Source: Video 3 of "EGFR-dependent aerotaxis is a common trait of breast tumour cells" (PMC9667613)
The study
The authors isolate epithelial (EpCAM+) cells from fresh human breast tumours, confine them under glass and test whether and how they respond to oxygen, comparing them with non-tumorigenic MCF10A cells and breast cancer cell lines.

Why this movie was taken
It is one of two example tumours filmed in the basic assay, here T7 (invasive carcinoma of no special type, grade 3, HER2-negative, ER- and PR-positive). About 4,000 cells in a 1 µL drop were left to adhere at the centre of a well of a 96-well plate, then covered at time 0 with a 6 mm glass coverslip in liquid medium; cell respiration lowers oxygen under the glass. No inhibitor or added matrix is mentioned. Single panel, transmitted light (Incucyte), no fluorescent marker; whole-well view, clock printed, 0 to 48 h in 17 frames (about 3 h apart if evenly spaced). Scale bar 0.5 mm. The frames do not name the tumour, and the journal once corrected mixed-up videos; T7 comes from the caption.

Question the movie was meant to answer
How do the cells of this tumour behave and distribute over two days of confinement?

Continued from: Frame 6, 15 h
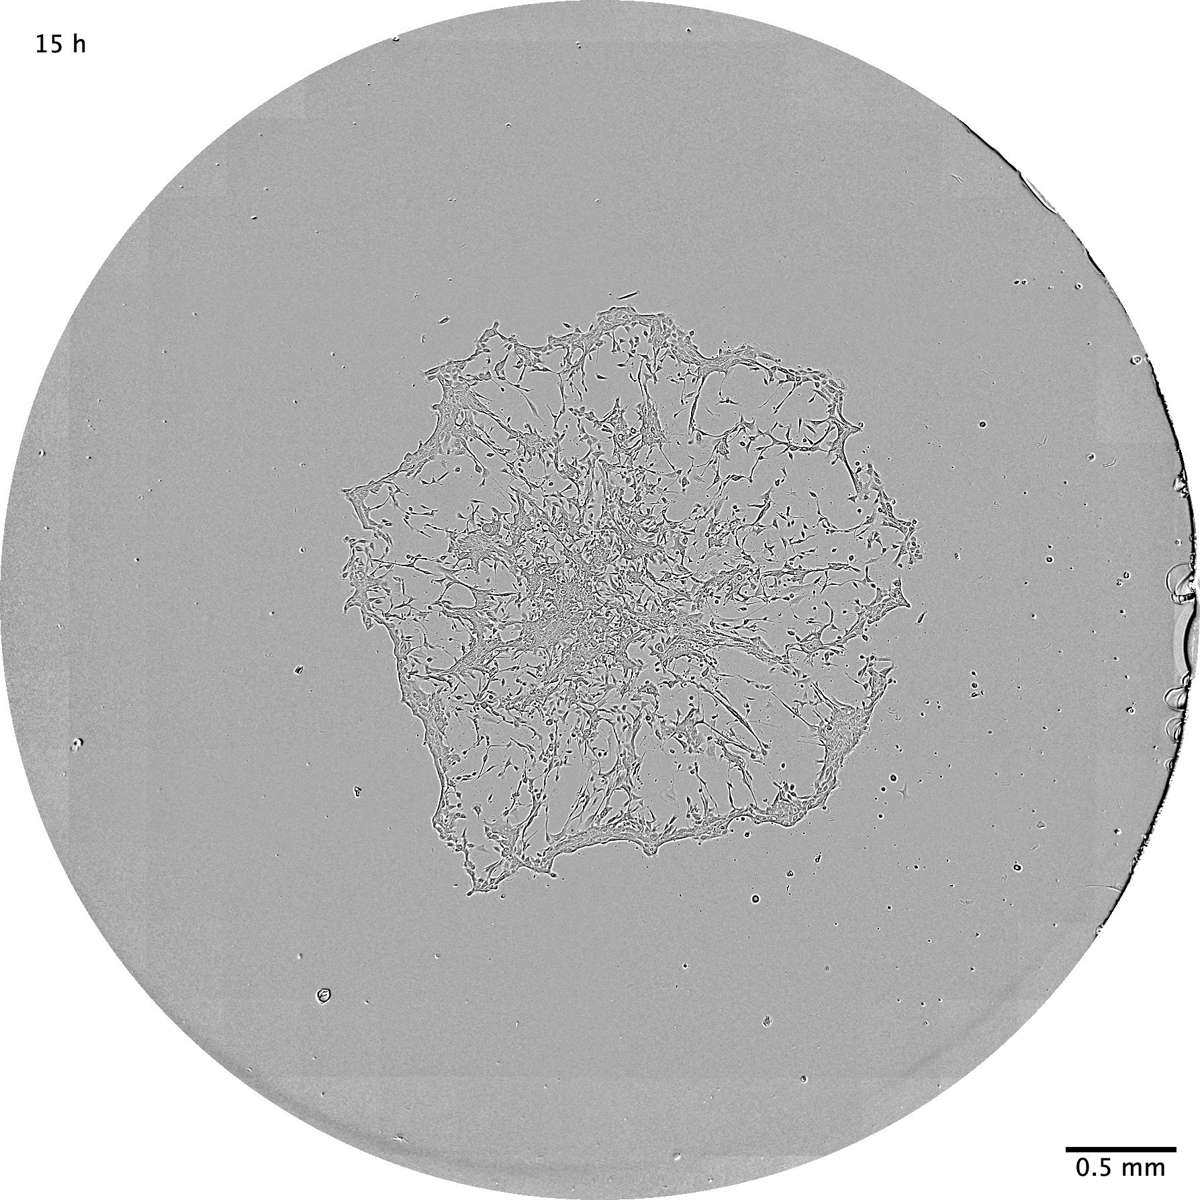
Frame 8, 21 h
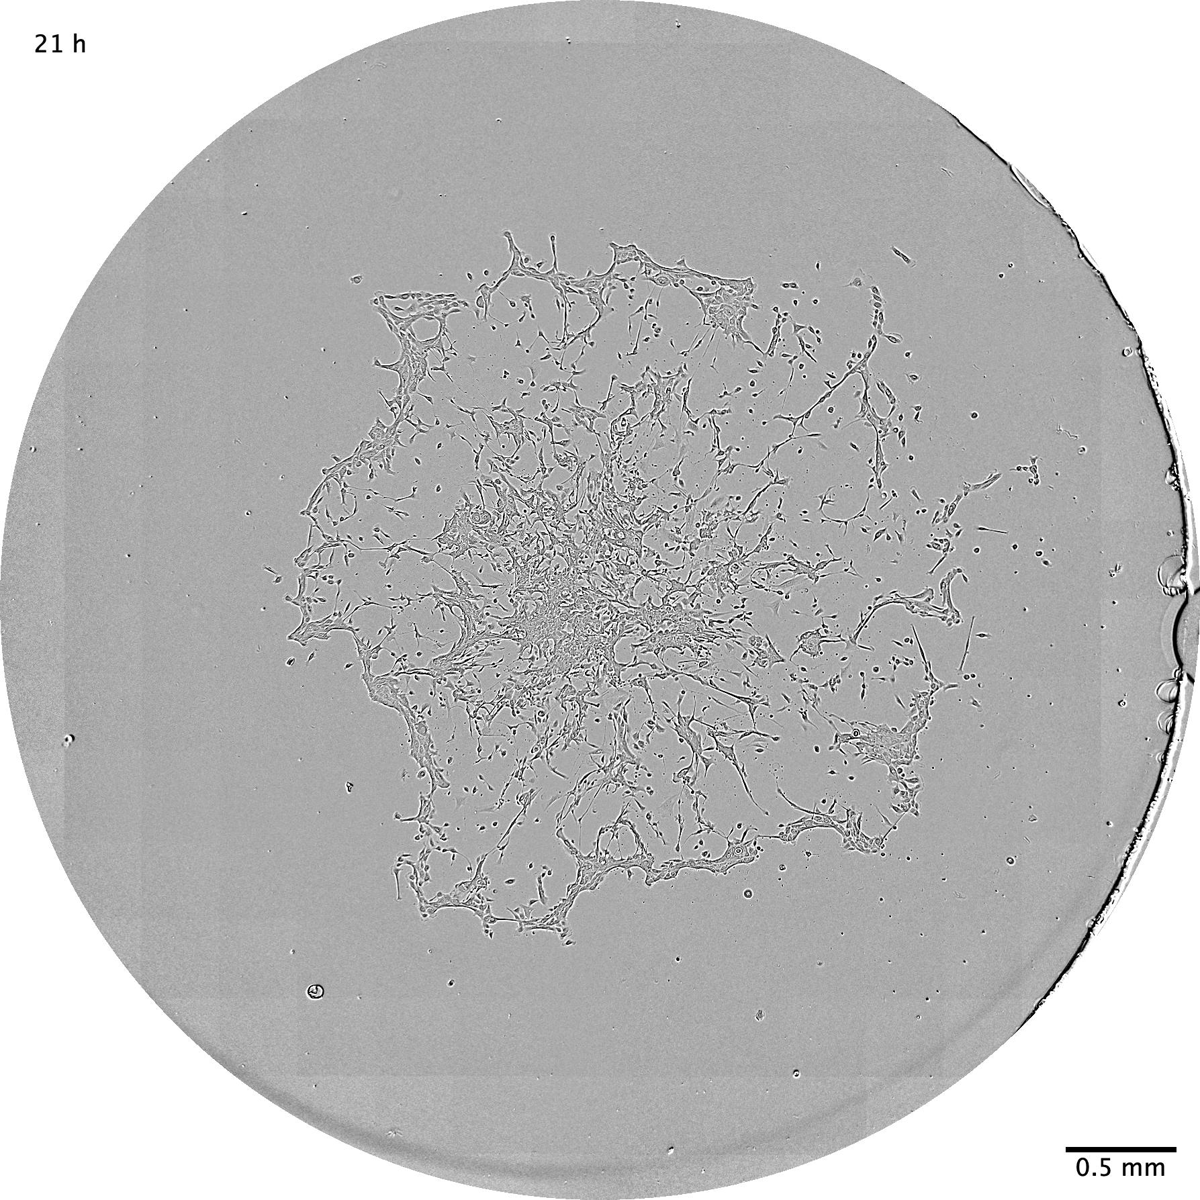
The carcinoma cells are switching from a cracked ring to scattered outward migration: some stay in cohesive arcs, while others travel as small clusters, chains and single cells. After correcting for the shared shift, most arcs advance roughly 120 to 380 µm over 6 h, bringing the main island to about 3 mm across.

On the flank facing the visible rim, the former ring has broken up most. A cluster and nearby cells there gain roughly 500 to 600 µm, if the same cells are followed, keeping a similar pace throughout. Releasing junctions probably frees them from slower neighbours. They travel outward rather than dispersing randomly, further weakening ring-wide tension as the driver. This growing asymmetry qualifies my 9 h view that rim distance matters little; a steeper local oxygen gradient is possible but unmeasured.

The dense core persists as the cell-poor zone around it widens. Its cells may be held by contacts, less motile or lacking a sufficient cue; nothing here shows they are dying.

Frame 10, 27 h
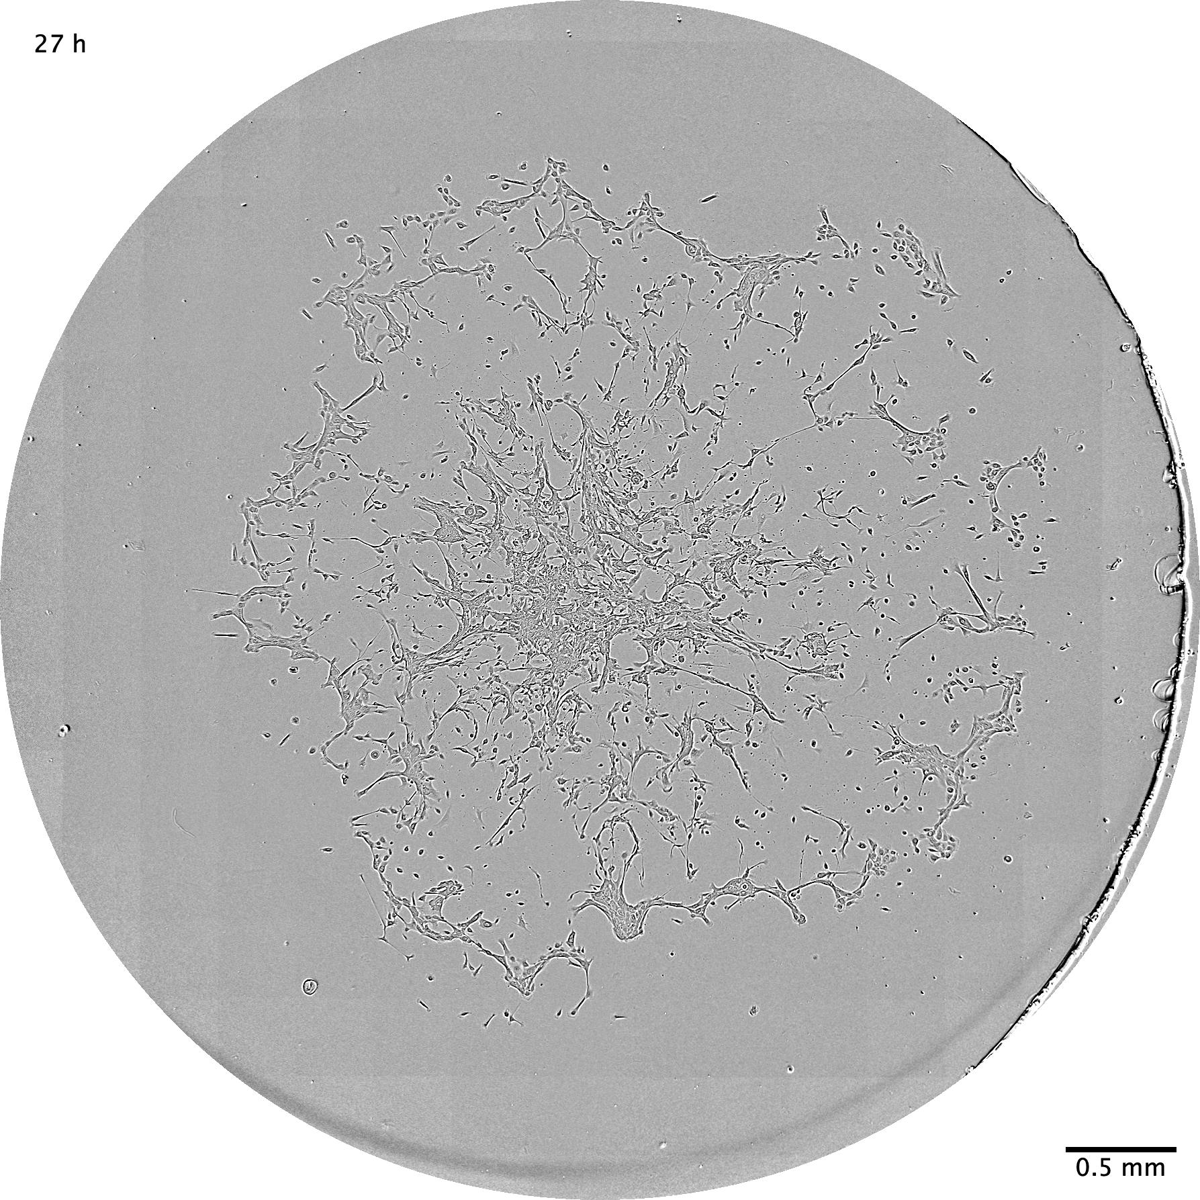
The carcinoma cells continue outward, but the rim-facing front is losing its lead as its outermost cells slow and followers close up behind them. After correcting for shared shift, most arcs advance roughly 200 to 390 µm over 6 h, widening the population to about 3.7 mm. Facing the visible rim, the few outermost cells gain perhaps 100 µm and sit 0.5 to 0.6 mm from it, while the denser cells behind advance about 250 µm, as fast as elsewhere, and gather into loose clusters. The front as a whole has therefore not stopped. This weakens my 21 h idea that a steeper gradient there drives faster spread. If oxygen is the cue, the leaders may have outrun the steep part of the gradient made by the cells behind them; lost contact with followers could also slow them.

Elsewhere the remaining arcs keep separating, with new gaps on the flank away from the rim and more single cells ahead of the margin. The core is not simply static: radial strands on its rim-facing side extend outward by about 100 µm or more, so some core cells probably are motile and may form a later wave.

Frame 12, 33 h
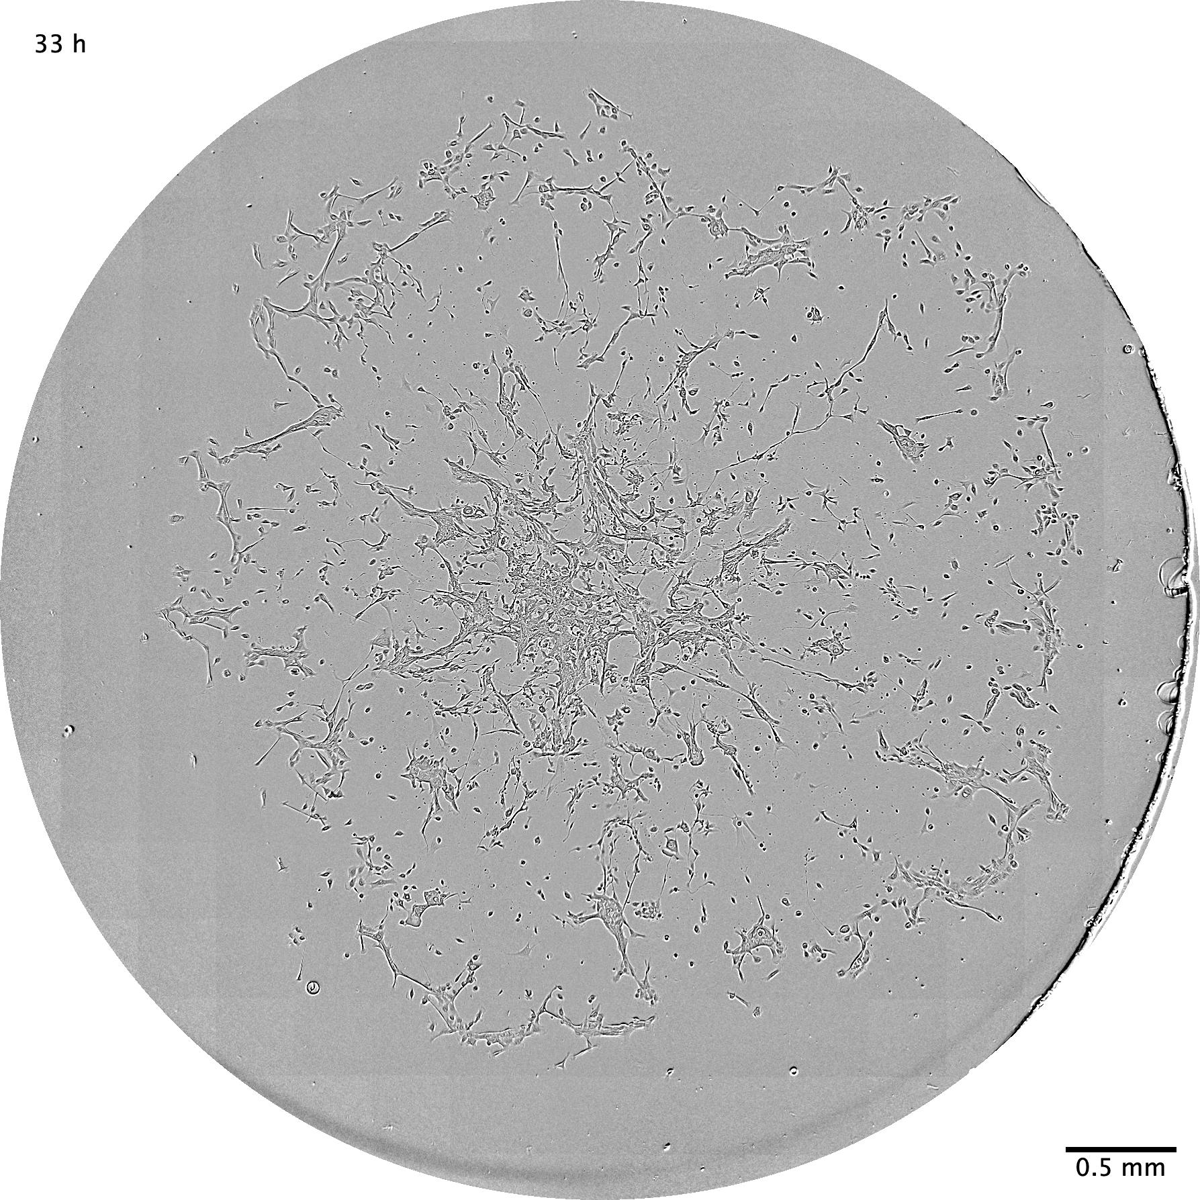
The carcinoma cells are drawing into a loose band on the rim-facing side, which moves more slowly than the other fronts. Its outermost cells gain only about 100 µm in 6 h and remain roughly 0.4 to 0.5 mm from the rim. Denser followers gain 150 to 200 µm and catch up, and one group that pointed toward the rim at 27 h now lies parallel to it. Other flanks, still farther from the hidden coverslip edge, mostly advance 200 to 400 µm, bringing the population to about 4.2 to 4.3 mm across. If oxygen guides them, the slower cells may be reaching levels where the cue weakens; this remains inferred.

Junction breakage does not seem final. The long chain on the flank beside the rim-facing lobe splits into separate clusters, yet neighbouring groups elsewhere are now linked by thin strands, suggesting contacts are remade. The core persists but becomes more porous as gaps open between its strands. Its cells are probably rearranging or leaving slowly, although local cell loss cannot be excluded.

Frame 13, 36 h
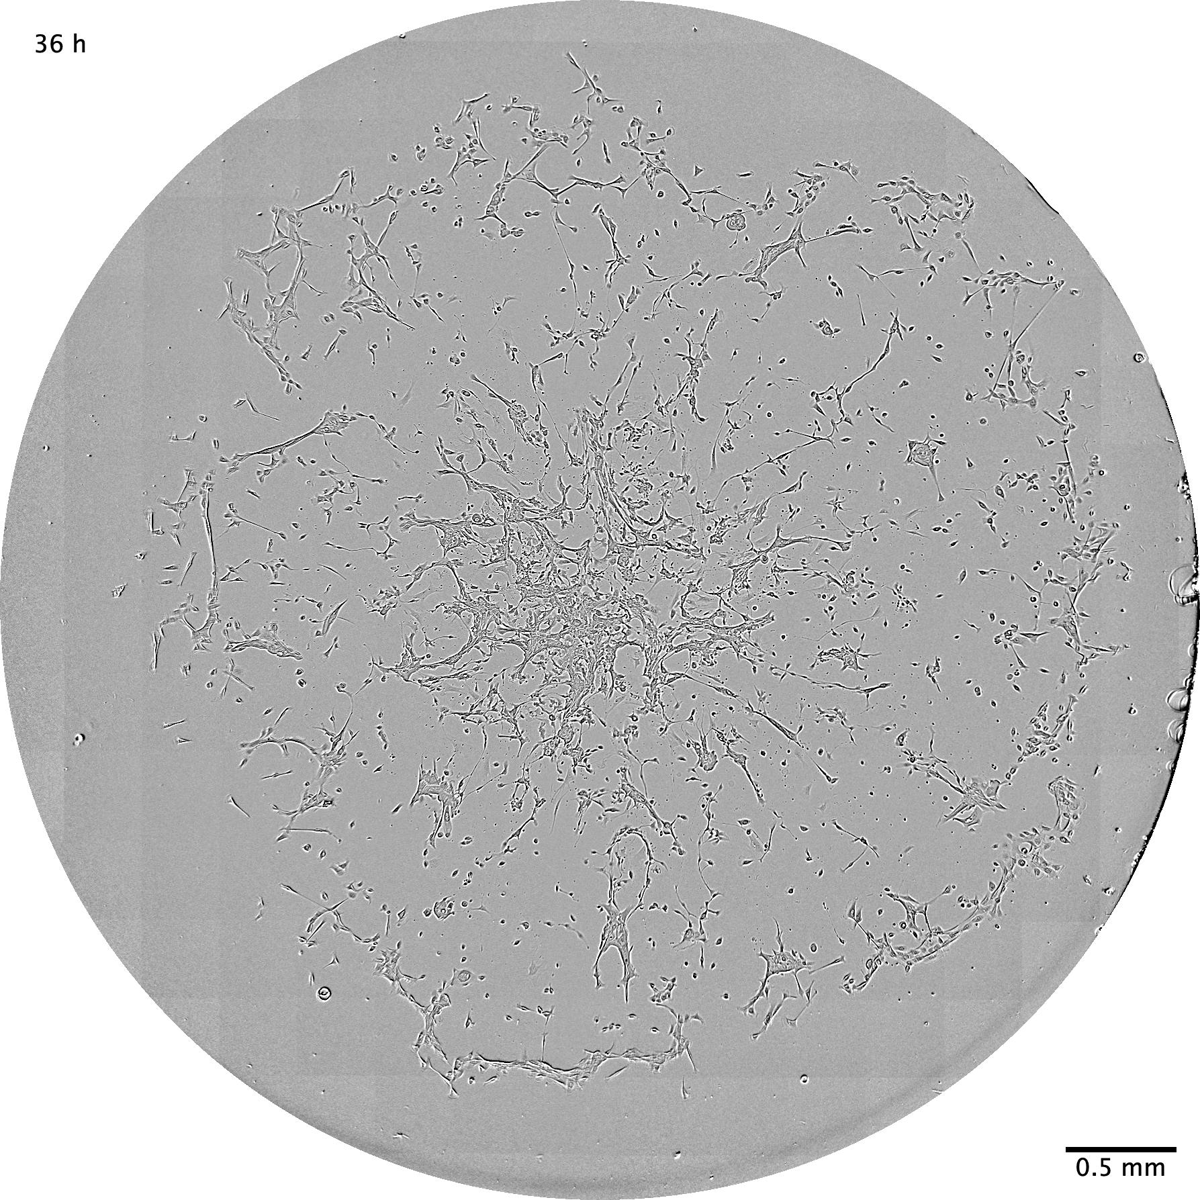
The carcinoma cells are reassembling scattered groups into long chains lying roughly parallel to the rim, while still moving outward. After correcting for the shared shift, most fronts gain about 60 to 180 µm in 3 h, and the population spans roughly 4.4 to 4.6 mm. The rim-facing groups now form a loose, broken line, and the two arcs on the neighbouring flank are smoother and each over 1 mm long. As leaders slow and followers arrive, cells probably meet and re-form junctions, supporting earlier hints that separation is reversible.

Much of the rim-facing band advances about 50 to 100 µm, and a few tips reach farther, so this flank remains slower than most but has not stopped. This fits a weakening oxygen cue, but crowding or cohesion could also slow cells.

Connections still fail: the inner cluster behind the rim-facing lobe has lost its link to the adjoining arc and gains little ground, its outer end shortened as if tension were released. The core persists, with only modest extension of its strands.

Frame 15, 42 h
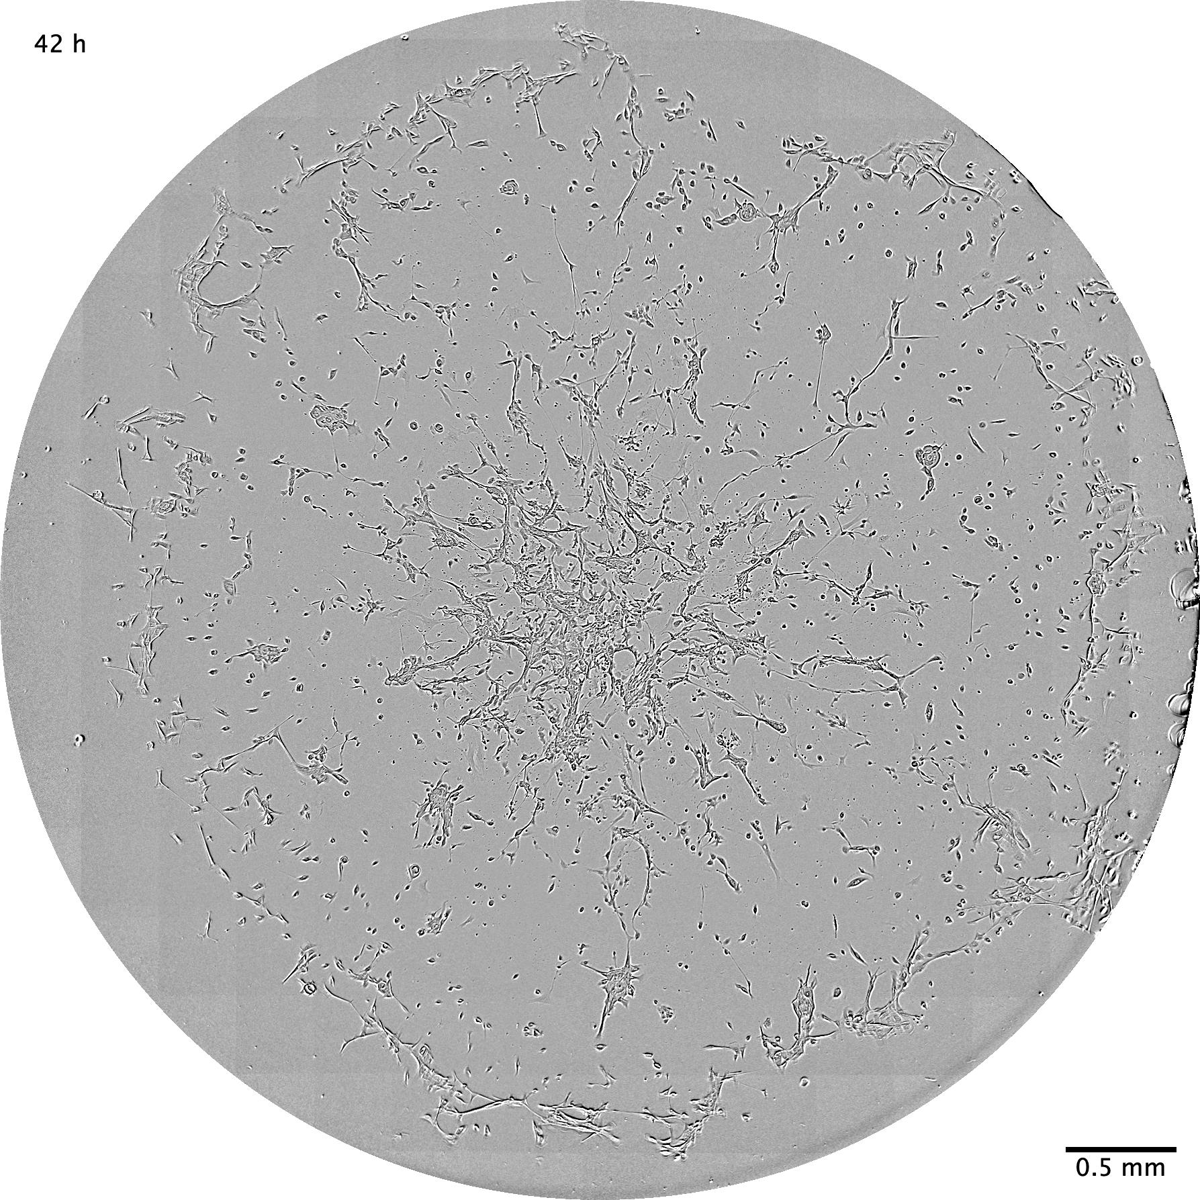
The carcinoma cells are still migrating outward, and one group has now reached the visible rim, probably the coverslip edge. The arc that lay about 0.4 to 0.5 mm from the rim's lower flank at 36 h travels roughly 300 µm and gathers there as a dense patch of elongated cells. The rest of the rim-facing band gains about 100 to 200 µm; its denser part lies 0.3 to 0.5 mm short of the rim, with leading cells within about 0.2 mm. My 33 h idea that the oxygen cue weakens about half a millimetre from the rim is therefore too simple; oxygen may differ locally, or cohesive groups may push on while sparser neighbours slow.

Elsewhere fronts advance about 150 to 250 µm, and the population spans roughly 4.6 to 5.1 mm.

Behind them, a chain at the core's rim-facing side absorbs a small cluster and extends over 200 µm outward, supporting a later wave from the core. Another inner cluster stays put and rounds up, perhaps having lost traction. Most of the core persists.

